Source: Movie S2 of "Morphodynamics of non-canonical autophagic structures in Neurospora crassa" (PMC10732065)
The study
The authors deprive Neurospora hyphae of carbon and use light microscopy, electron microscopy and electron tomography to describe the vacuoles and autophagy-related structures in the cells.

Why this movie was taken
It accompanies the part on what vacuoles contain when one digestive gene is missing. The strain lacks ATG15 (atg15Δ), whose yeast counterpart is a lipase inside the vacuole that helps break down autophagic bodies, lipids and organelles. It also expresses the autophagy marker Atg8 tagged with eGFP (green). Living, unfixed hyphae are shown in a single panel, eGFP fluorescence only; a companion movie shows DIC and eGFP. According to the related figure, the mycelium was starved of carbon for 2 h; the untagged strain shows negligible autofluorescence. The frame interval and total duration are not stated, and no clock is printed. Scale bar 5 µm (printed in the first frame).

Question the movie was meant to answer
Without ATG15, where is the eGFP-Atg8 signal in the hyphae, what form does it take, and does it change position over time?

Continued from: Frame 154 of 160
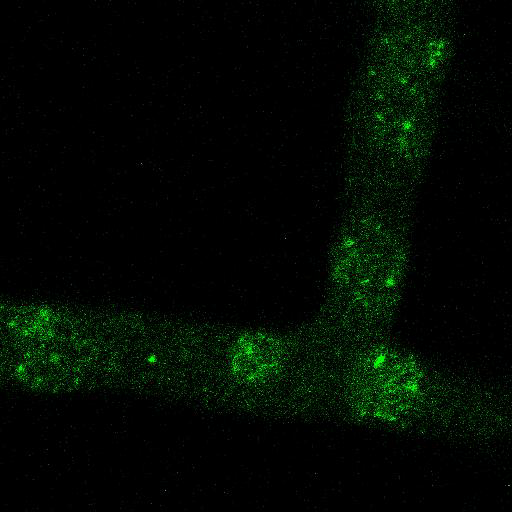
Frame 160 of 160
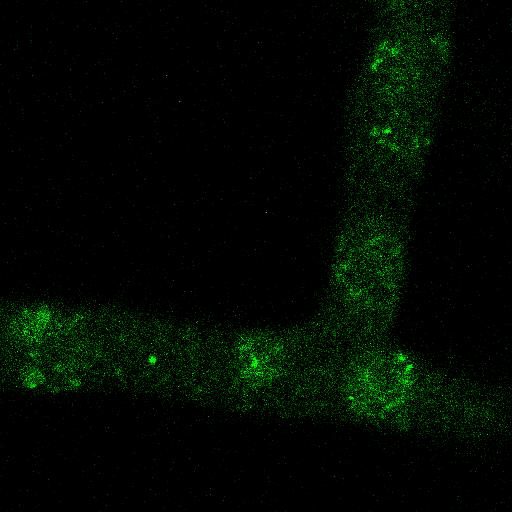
The lone Atg8 structure in the cytoplasm now hardly moves: its bright punctum stays within about 0.2 µm in every view while bodies inside the vacuoles rearrange each time. This contrast supports a phagophore or autophagosome that is tethered or held by crowded cytoplasm, apart from the fluid vacuole lumen. Its earlier wandering was therefore intermittent, and it is never seen reaching a vacuole.

The round vacuole's eGFP-Atg8 goes from edge spots to haze, briefly outlines the rim, then clusters centrally, again a passing arrangement. The junction vacuole loses its elongated branch-side focus, fills with coarse clumps, and ends with foci along the edge away from the round vacuole. The lower branch vacuole dims, regains a row of foci, and ends hazy; the movie stops before another recovery could show.

Across the movie, Atg8-positive bodies, probably undegraded autophagic bodies, keep mixing inside stationary vacuoles. The vacuoles fade slowly by about 9 to 18% and the cytoplasm by about 7%, while the grainy contrast inside the vacuoles is unchanged. Bleaching could account for the fading, and there is no sign of bodies being cleared. That fits loss of ATG15, although without a wild-type comparison here the movie cannot prove the cause.

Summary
Carbon-starved hyphae recycle cytoplasm through autophagy. In yeast, vacuoles receive Atg8-carrying autophagic bodies, and Atg15 opens their membranes for digestion. This atg15Δ hypha shows faint, probably cytosolic eGFP-Atg8 and five stationary round compartments, about 4 to 5 µm across, filled with brighter bodies: one in the main hypha, one at the junction and three in the branch. Smooth vacuoles lie at the same places in the companion transmitted-light movie. From frame 2 onward, bodies inside them rearrange so completely that consecutive frames are no more alike than distant ones, as expected for Brownian motion in a fluid lumen. Averaged over time, each vacuole is evenly filled without a bright rim, so Atg8 does not accumulate on its membrane. The lower branch vacuole repeatedly fades to haze and regains bright foci (frames 14 to 20, 52, 57, 71, 114), about as often as chance passage of bodies through focus predicts, so digestion need not be invoked. The far patch behaves differently, keeping a clump in place. Between compartments, isolated puncta, probably phagophores or autophagosomes, wander slowly (frames 1 to 53 and 79 to 154) or stay nearly still (frames 154 to 160), with no delivery seen. At frame 160 every compartment still contains Atg8 signal, after a slow fade of 9 to 18% that bleaching could explain. No clock is given, so rates are unknown.

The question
The movie answers most of it. Most bright eGFP-Atg8 lies as submicron puncta and grains inside rounded or hypha-wide vacuoles, with faint cytoplasmic haze and a few isolated puncta outside (frames 1, 25, 52, 78, 160). It clearly changes position: puncta reshuffle within vacuoles that stay put, from frame 2 to frame 160, without directed transport or visible clearance. Localisation inside vacuoles rests on free mixing within a fixed outline and on the matching vacuoles in transmitted light. Another vacuole seen there beyond the junction shows eGFP barely above the cytoplasm, so vacuoles may be unequally loaded, or that one may lie out of focus. Calling the puncta autophagic bodies is an inference, and blaming persistence on missing ATG15 needs a wild-type comparison. Most individual vacuolar puncta could not be tracked.

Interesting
1. The far patch's branch side keeps a clump in nearly the same place from frame 1 to frame 160, loosening at times (around frame 74), while vacuole contents are reshuffled every frame. It may be bodies stuck together in a crowded vacuole, or a cluster of phagophores and autophagosomes in the cytoplasm. High confidence in the contrast, low in the cause. Test with a vacuolar membrane marker, fast 3D imaging and tomography.

2. Larger bright foci sometimes linger near one edge of a vacuole for several frames (junction vacuole, branch-facing edge, frames 25 to 31, and the edge away from the round vacuole, about 119 to 130; round vacuole, 57 to 62). They keep shifting and then disperse, which fits large or clumped bodies inside better than a phagophore assembly site outside. Low to moderate confidence. Test by co-imaging early autophagy proteins, such as Atg1 or Atg9, with a membrane marker.

3. An isolated cytoplasmic punctum moved within about 0.2 µm over frames 154 to 160, after wandering like a random walker earlier (frames 79 to 107), while vacuolar contents mixed. It may alternate between tethered and free states. Fairly confident about the contrast, less about its identity over time. Test with timed 3D tracking, ER and cytoskeletal markers, and microtubule or actin inhibitors.

